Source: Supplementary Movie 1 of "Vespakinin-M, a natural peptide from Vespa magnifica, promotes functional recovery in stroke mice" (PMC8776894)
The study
The authors examine Vespakinin-M (VK), a small bradykinin-like peptide from the venom of the wasp Vespa magnifica, in mice with experimental stroke and in cultured cells deprived of oxygen and glucose and then resupplied (OGD/R), a culture model of ischaemia and reperfusion.

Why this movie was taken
It is part of the basic description of how the peptide distributes. HT22 cells, a mouse hippocampal neuronal line, were put through OGD/R and given VK tagged with the green dye FITC at its N-terminus. Green reports the FITC label, in the medium as well as at cells; the grey image appears to be transmitted light. The supplement gives 100 nM VK and 15 min of incubation at 37 °C before imaging; the main text gives 7.35 µM, so the dose is unsure. A separate movie shows FITC without peptide as the negative control. Single panel, confocal (Zeiss LSM 880), 10 frames over about 90 min, roughly 10 min apart, with a printed clock. Scale bar 10 µm.

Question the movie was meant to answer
Where is the labelled peptide relative to the cells, and does this change over the recording?

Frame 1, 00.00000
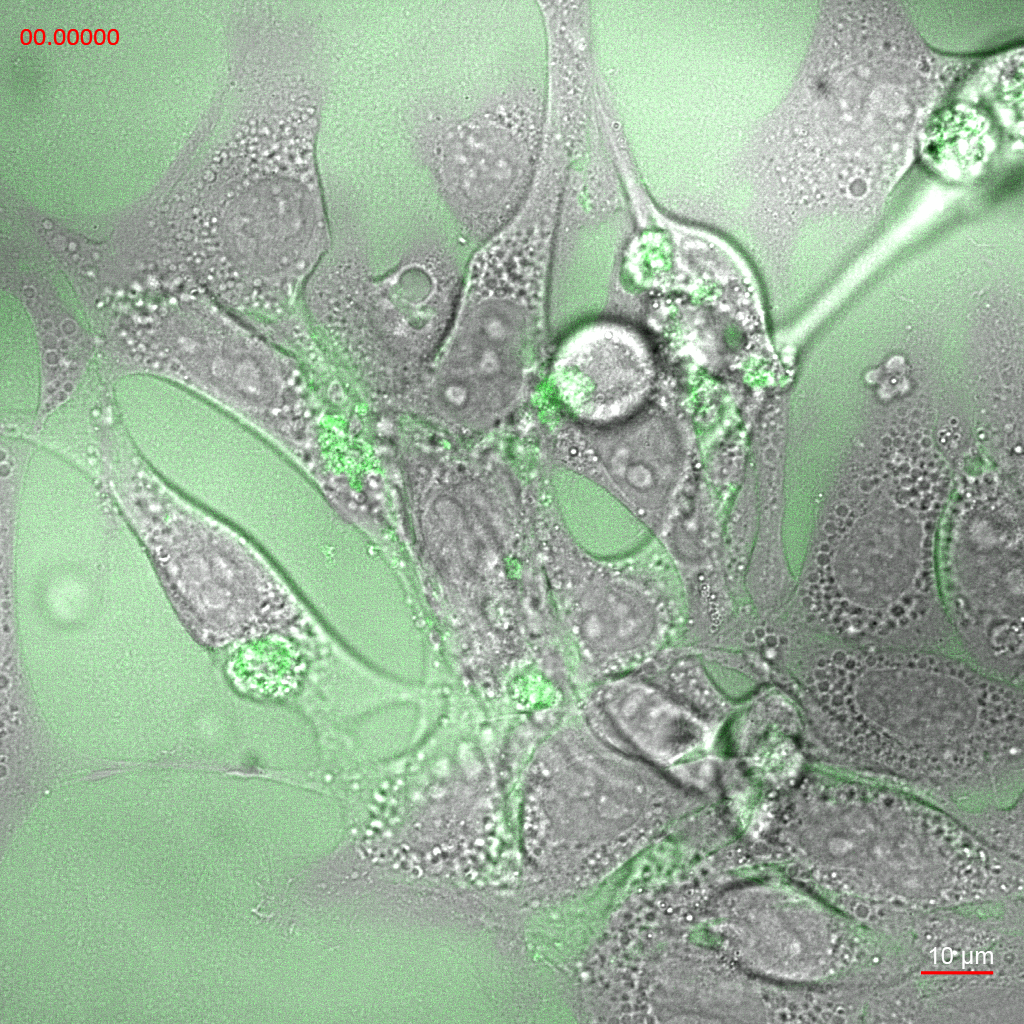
HT22 hippocampal neurons are sharing their medium with a tagged bradykinin-like peptide, and the question is whether it stays outside, binds the surface or gets in. Small hydrophilic peptides do not normally cross an intact membrane freely. In other cells, bradykinin binds B2 receptors, which can carry it inward by endocytosis, while injured membranes can let solutes leak in. OGD/R makes both routes plausible.

At clock zero, after incubation with the peptide, most cells still exclude it: FITC-VK fills the spaces between them, while nuclei with clear nucleoli and most of the cytoplasm stay dark. Their membranes are therefore probably still barriers. The many round vesicles or droplets around the nuclei, also mostly unlabelled, fit metabolic stress, though without an untreated control I can't assign them to OGD/R.

The label is already concentrated in granular patches beside some cell bodies, at contacts between cells, and on a rounded, refractile cell that is probably detaching or dying. These patches could be surface-bound peptide, endocytic clusters, or peptide stuck to blebs and debris; one optical plane cannot separate them. FITC also dims in acid, so peptide in late endosomes or lysosomes could be under-reported. The signal follows the dye, not proven intact peptide.

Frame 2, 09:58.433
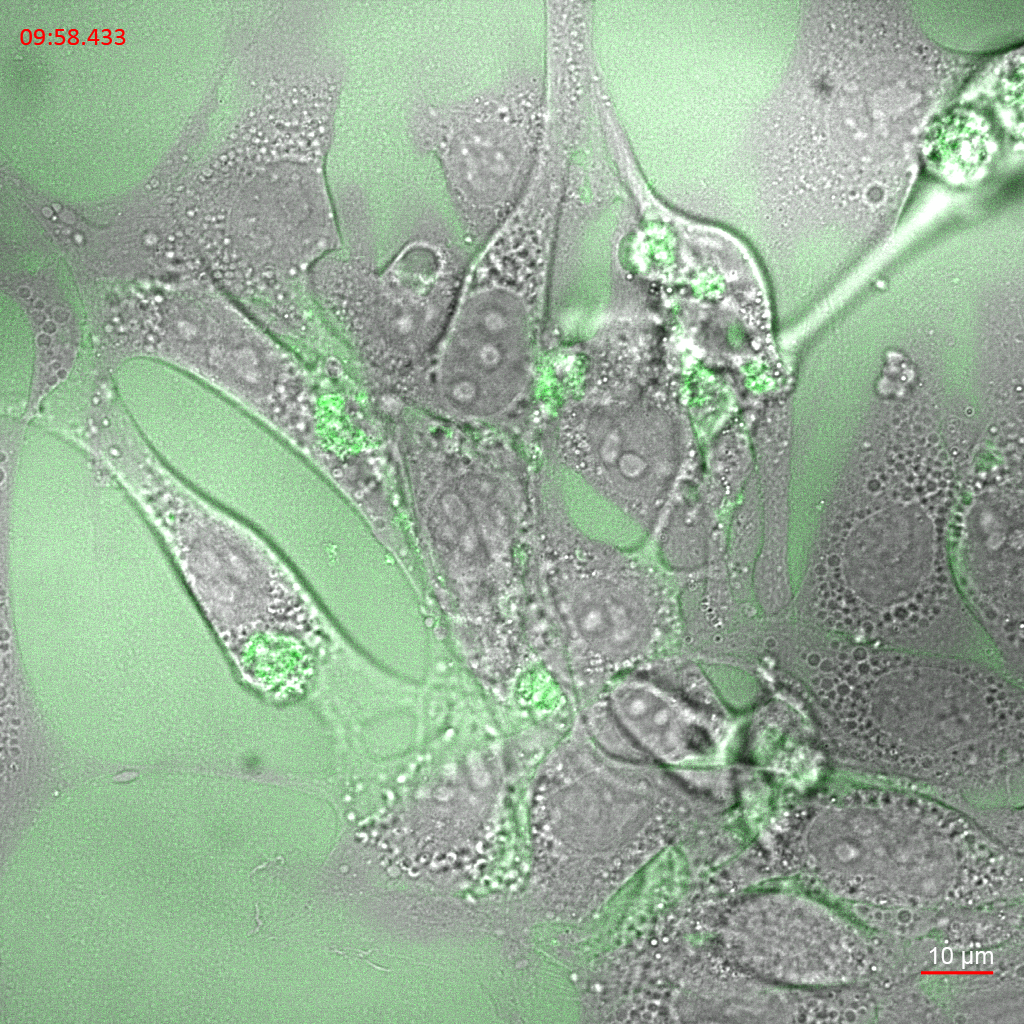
The neurons keep FITC-VK out of their nuclei and most of their cytoplasm for another ten minutes beside labelled medium, so there is no sign of general leakage. The label stays in the same few clusters, without a clear increase in number or brightness.

These clusters seem to be attached to cells or held inside them. The tapered cell by the large open space shifts and draws in its end, and its cluster moves with it, now sitting within the rounded tip. Loose debris would be less likely to keep pace. Endocytic compartments gathered near the nucleus would fit, but so would peptide stuck firmly to the membrane.

The rounded, refractile body has gone, exposing granular cytoplasm next to a nucleus with clear nucleoli. It may have detached, or been a large bleb that retracted; ten-minute sampling misses the step. Its neighbouring cluster remains, which corrects my earlier note: at least much of that label belonged to the adjoining cells or their contact, not to the rounded body.

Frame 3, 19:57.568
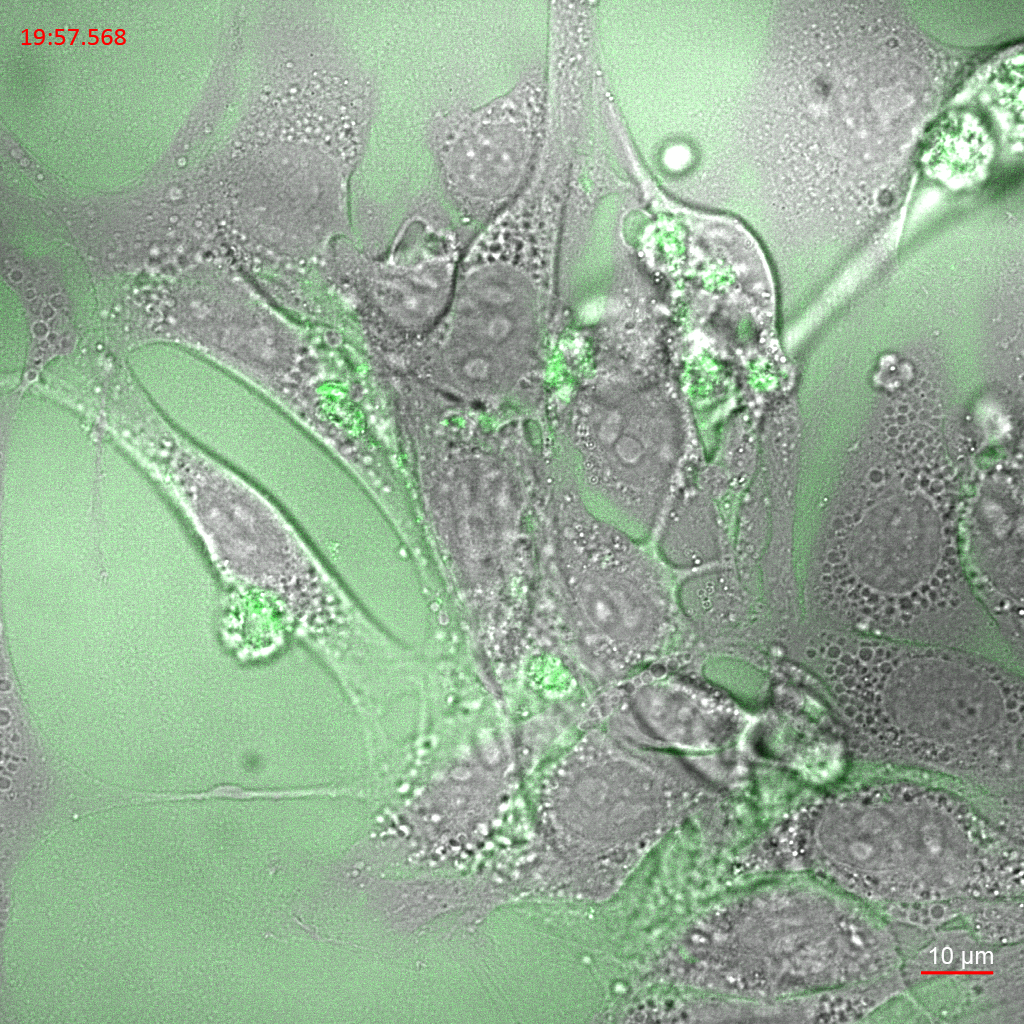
The neurons still keep FITC-VK out of their nuclei and most of their cytoplasm after another ten minutes, so their membranes continue to hold it back while the cells move and reshape.

The tapered cell gives the most useful clue. Its cluster, which seemed to lie inside the rounded tip, now bulges from its flank as a granular body nearly 10 µm across, while a thin sheet or process extends past it. This weakens my earlier perinuclear-endosome reading: the label may sit in a large bleb, or on a cell fragment stuck to the surface that the cell drags along. Dying fragments can bind peptide nonspecifically or let dye in, so this cluster is not good evidence of receptor uptake.

In the lower group, an oval cell that showed a clear nucleolus at clock zero now shows neither nucleolus nor a clear nuclear outline, while neighbouring nuclei keep theirs. It is probably entering mitosis, though a focus change could hide the same features.

The other clusters persist at cell contacts and beside nuclei, changing shape slightly without spreading into the cytoplasm. That suggests local retention, but cannot tell surface binding from endocytosis.

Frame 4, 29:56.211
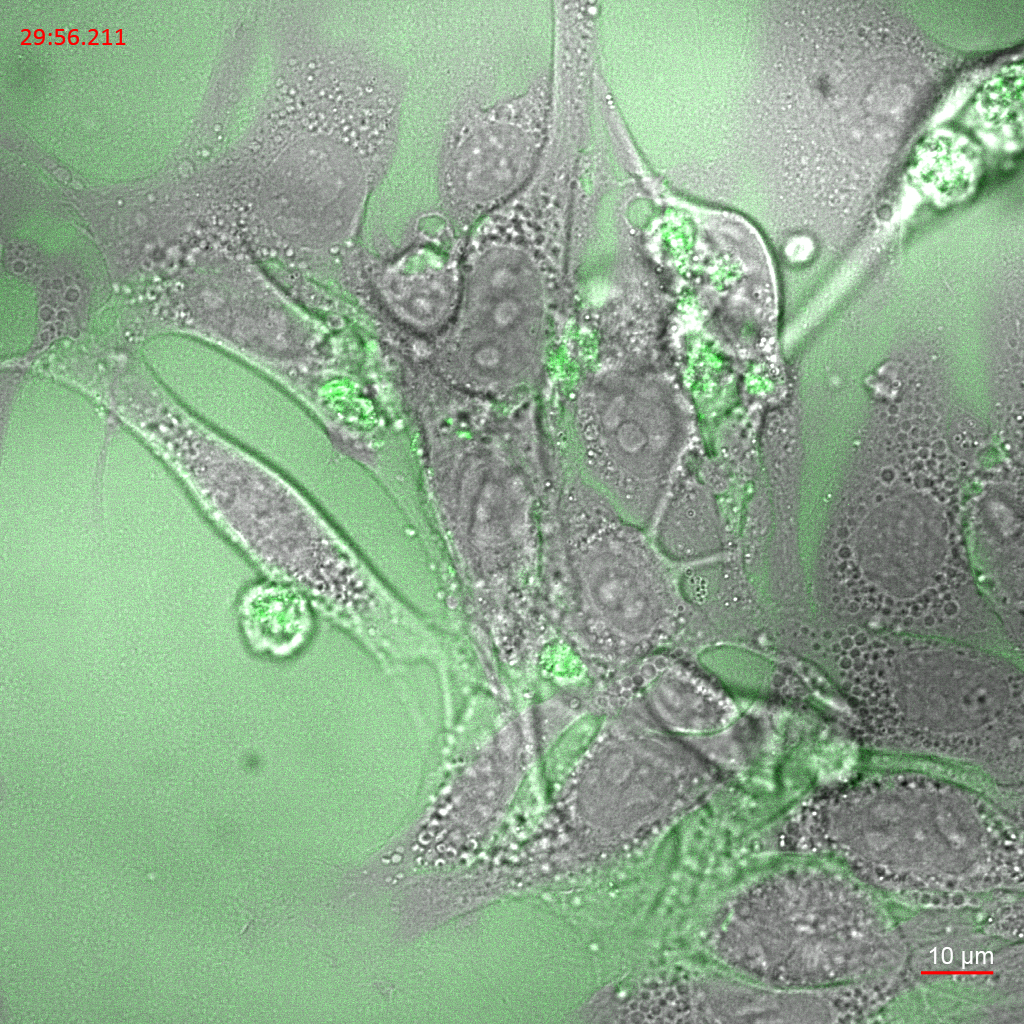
The neurons continue to exclude FITC-VK while they rearrange. Two cells in the lower group draw apart, and the narrow gap between them, which already held label, widens into a clean slit at about the level of the medium, while the nuclei and cytoplasm on either side stay dark. Some diffuse label within the group is therefore simply medium in gaps, and its area can grow when cells move, without any uptake.

The tapered cell has lengthened and slimmed, and its cluster has become a rounder, sharply rimmed body sitting against its flank. That strengthens the bleb or attached-fragment reading, though a narrow cytoplasmic connection could be hidden in this plane. The similar granular bodies on the thick process shift a few micrometres along it, so they too probably ride on or within that cell.

The oval cell in the lower group now has a rounder outline and still shows no nucleolus or nuclear outline, which strengthens the reading that it has entered mitosis.

Clusters beside other nuclei and at contacts persist without clear growth in number. After half an hour of imaging, the label remains locally concentrated, but its entry into healthy cells is still unproven.

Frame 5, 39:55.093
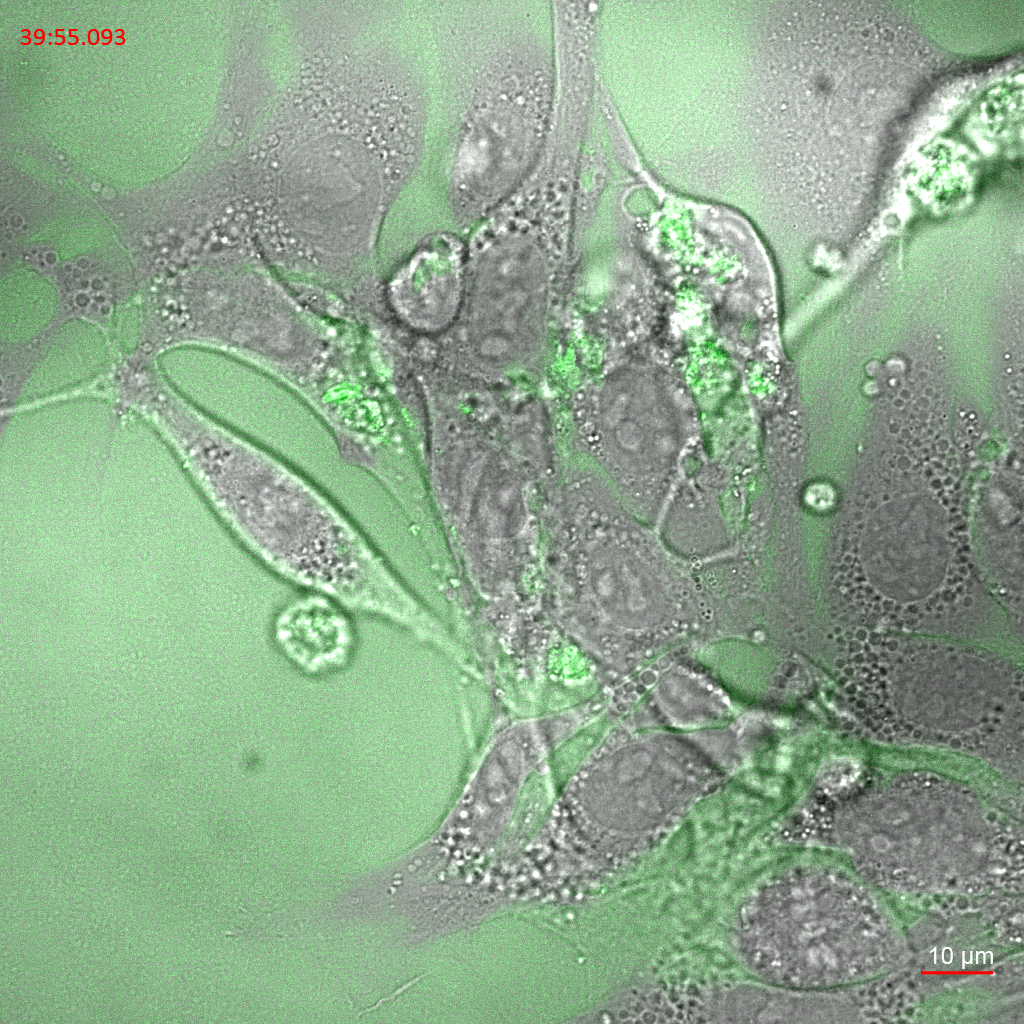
The oval cell in the lower group is now probably in metaphase. It has rounded up, and clumped material about 11 µm long lines up across its middle, as a chromosome plate seen edge-on would, with no nuclear outline left. FITC-VK stays out of it.

The tapered cell has drawn its broad trailing sheet into a narrower process reaching the lower group. Its labelled body has shifted about 6 µm with the cell's flank and now touches it over only a narrow contact, with a granular interior and a sharp rim. That favours an attached fragment or nearly pinched-off bleb over an internal endocytic compartment, though a thin stalk could still connect them. Its label, about twice the medium's at its brightest until now, has dropped close to the level of the medium. The body may have risen out of the thin fluorescence section, or released its label.

A small cell in the upper group has become more rounded and refractile, and its labelled cap now appears within its outline. Engulfment is possible, but medium held in a membrane fold, or label lying above or below the cell, would look the same.

Elsewhere the neurons still exclude FITC-VK from their nuclei and most of their cytoplasm, and the main clusters remain without clear growth in number.

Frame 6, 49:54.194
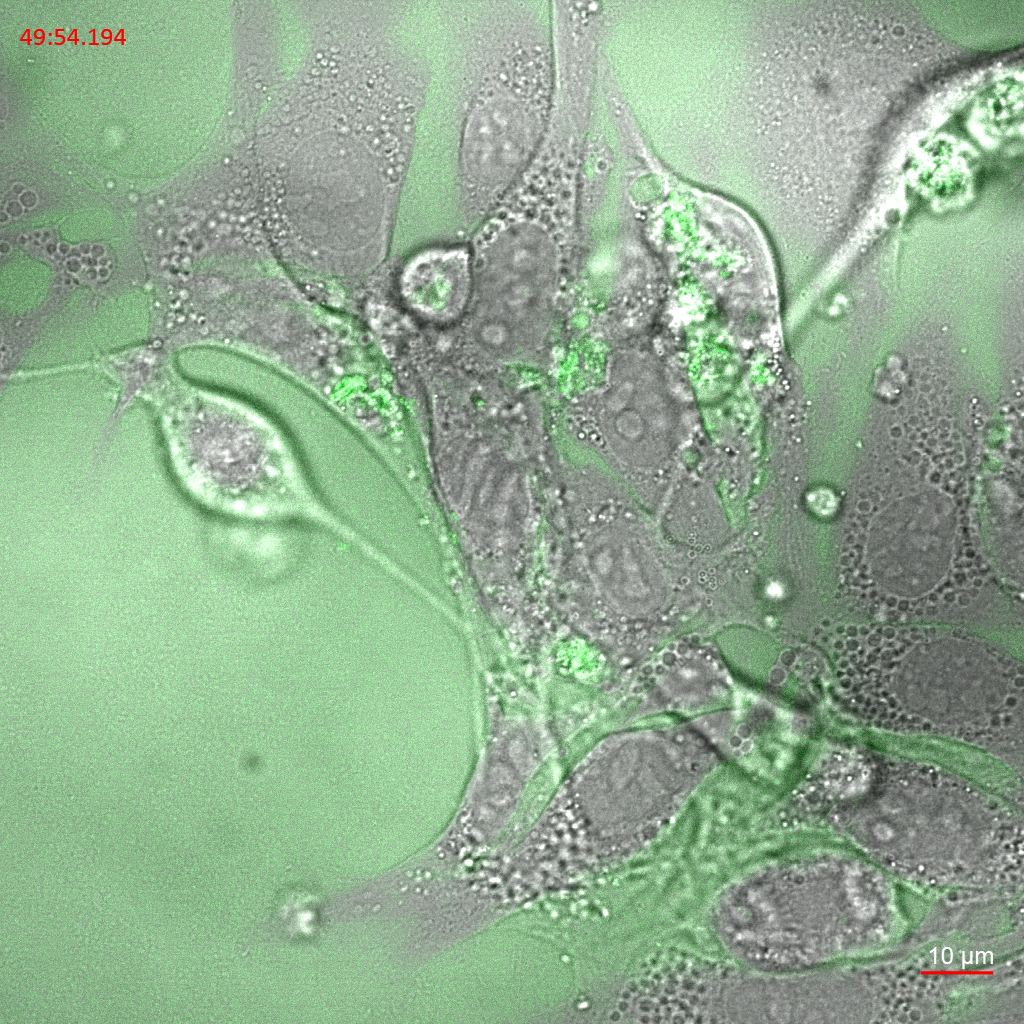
In the lower group, the oval cell divides its chromosomes. The single central band has become two parallel bands about 14 µm apart, with a clear zone between them, inside a cell that has lengthened along the same axis. That is anaphase, so this cell is still cycling after OGD/R with the peptide present, and it keeps FITC-VK out even in mid-division.

The tapered neuron has let go of much of its attachment and pulled its body up toward its upper contact. Over ten minutes it changes from a long spindle to a compact drop tethered to the lower group by a thin process. Actomyosin contraction probably drives this; it could also be rounding for mitosis, but no chromosome plate is resolved. Its centre still excludes FITC-VK. The pale, medium-level label around its margin could be medium beneath the lifted edge, so I wouldn't call it uptake.

Its labelled body comes along, travelling about 14 µm, but now lies blurred at the cell's flank, out of the focal plane. Staying with the cell through such a move suggests firm adhesion or a remaining stalk.

The small refractile cell's label now sits more centrally; engulfment and a membrane fold both remain possible. Other clusters reshape without clear growth, and neighbouring nuclei stay dark.

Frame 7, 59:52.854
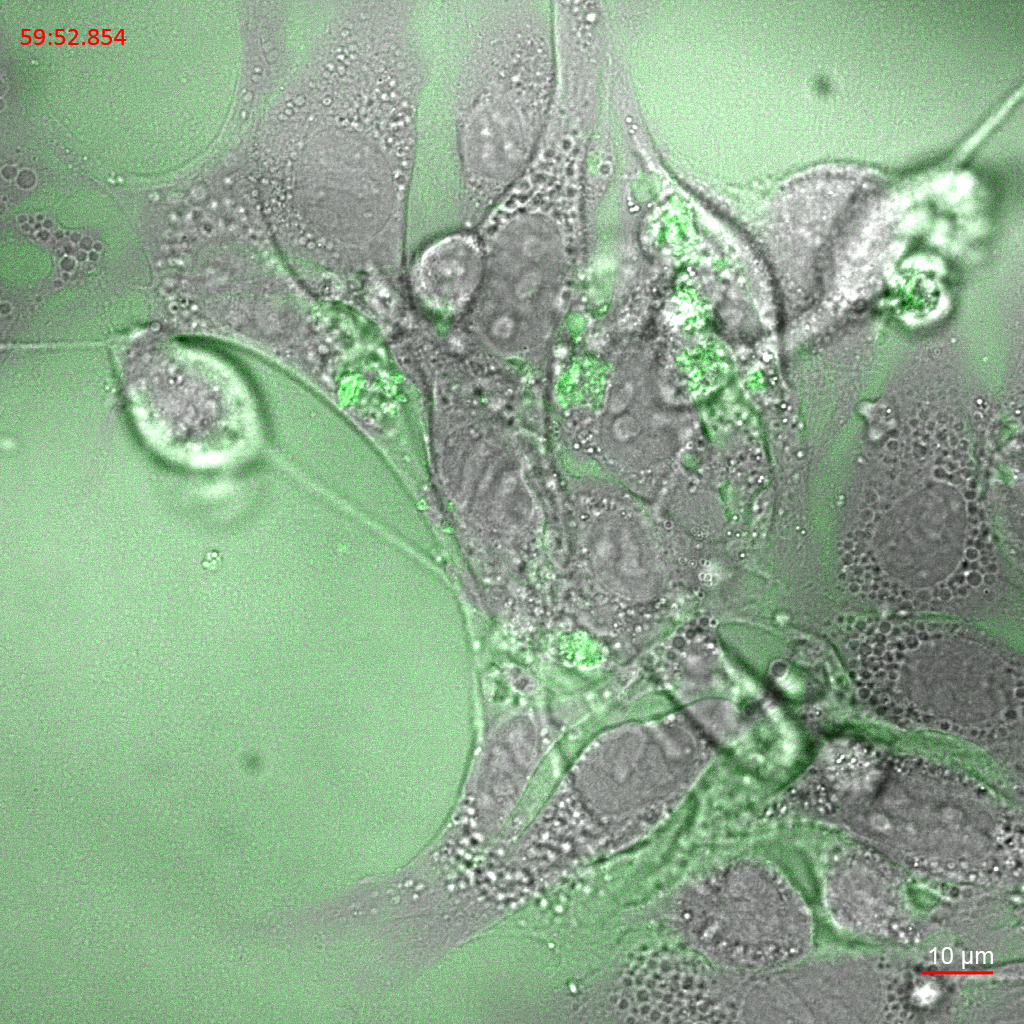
The dividing cell in the lower group completes or nearly completes cytokinesis. Where two chromosome bands stood in one outline, two smaller cells now sit with labelled medium in the cleft between them. FITC-VK fills the cleft because it is extracellular space; both daughters exclude it.

The cell with the thick process now contracts much as the tapered neuron did, probably by releasing adhesions and pulling on actomyosin. Its broad, spread sheet, in which a nucleus had been visible, draws in within ten minutes, leaving medium behind, and a domed cell body tethered by a thin fibre takes its place. At least one of its granular, labelled bodies travels about 17 µm with it, and blurred material comes along beside it. That strengthens the case for firm attachment, though travel doesn't distinguish surface binding from uptake. The tapered neuron goes on drawing up toward its upper contact, its blurred flank body still beside it.

The small refractile cell has not taken up its central label. The labelled patch, still close to the level of the medium, now lies at the cell's lower edge. A pocket of medium in a fold or beneath the cell explains this better than engulfment.

Other clusters persist without spreading into cytoplasm.

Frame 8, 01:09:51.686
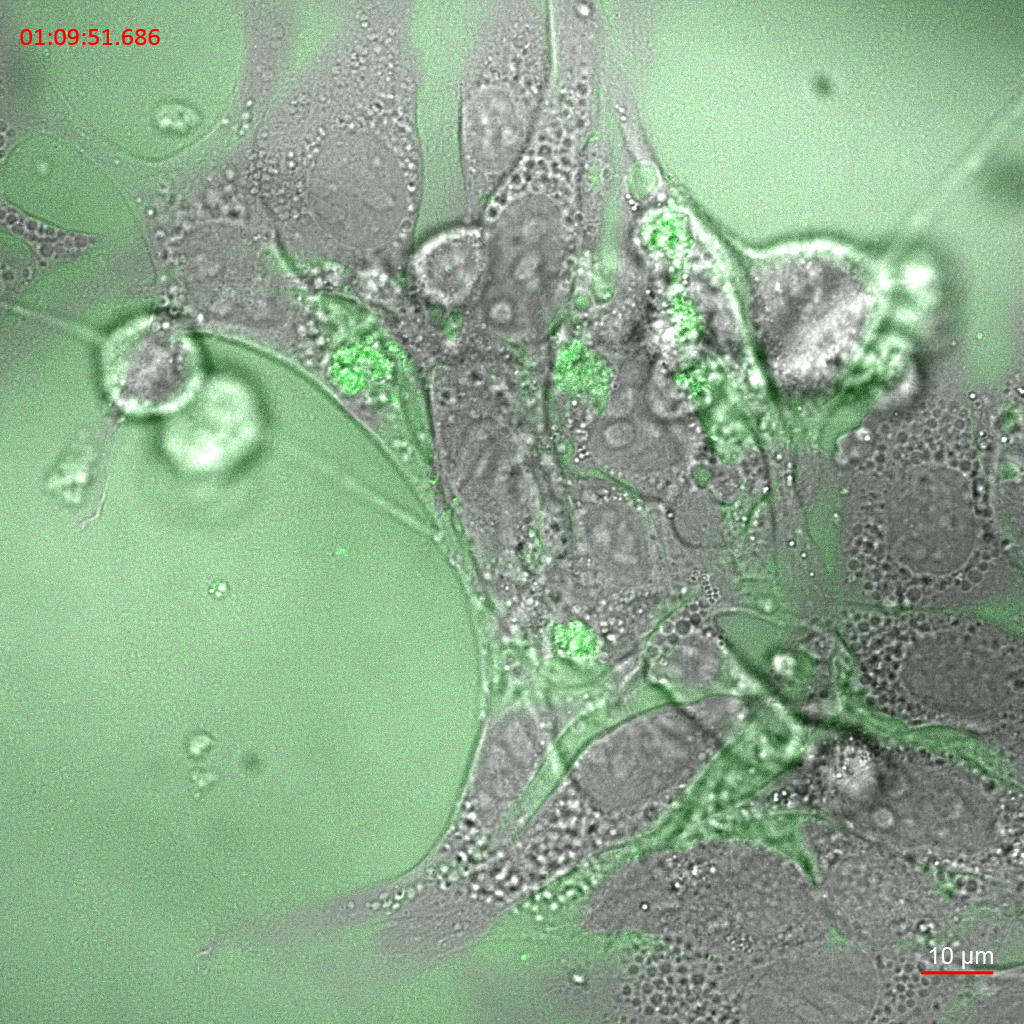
Where the tapered neuron hung as a single drop, two spheres about 14 µm across now sit side by side. One lies at the old upper contact with a dark interior; the other is blurred, on the side of the old tether to the lower group. The neuron has probably divided, with the tethers as retraction fibres left from its spread shape, though no chromosomes or furrow were seen and a neighbouring cell could have rounded beside it. A fainter, more blurred body beyond the second sphere is probably the labelled body that has ridden on the flank, so I would not take the second sphere for that body.

In the lower group, the two daughters flatten and spread, closing most of the labelled cleft between them. This is ordinary post-mitotic respreading, and both still exclude FITC-VK.

The thick-process cell pulls into a thicker dome and its distal fibre goes out of focus. Its granular bodies stay at its rim, so their attachment survives the contraction, but their label no longer stands out above the medium; they have probably been lifted out of the fluorescence section.

The small refractile cell now lies beside its former labelled patch, which stays outside it. Elsewhere the clusters persist without clear growth in number, and nuclei stay dark.

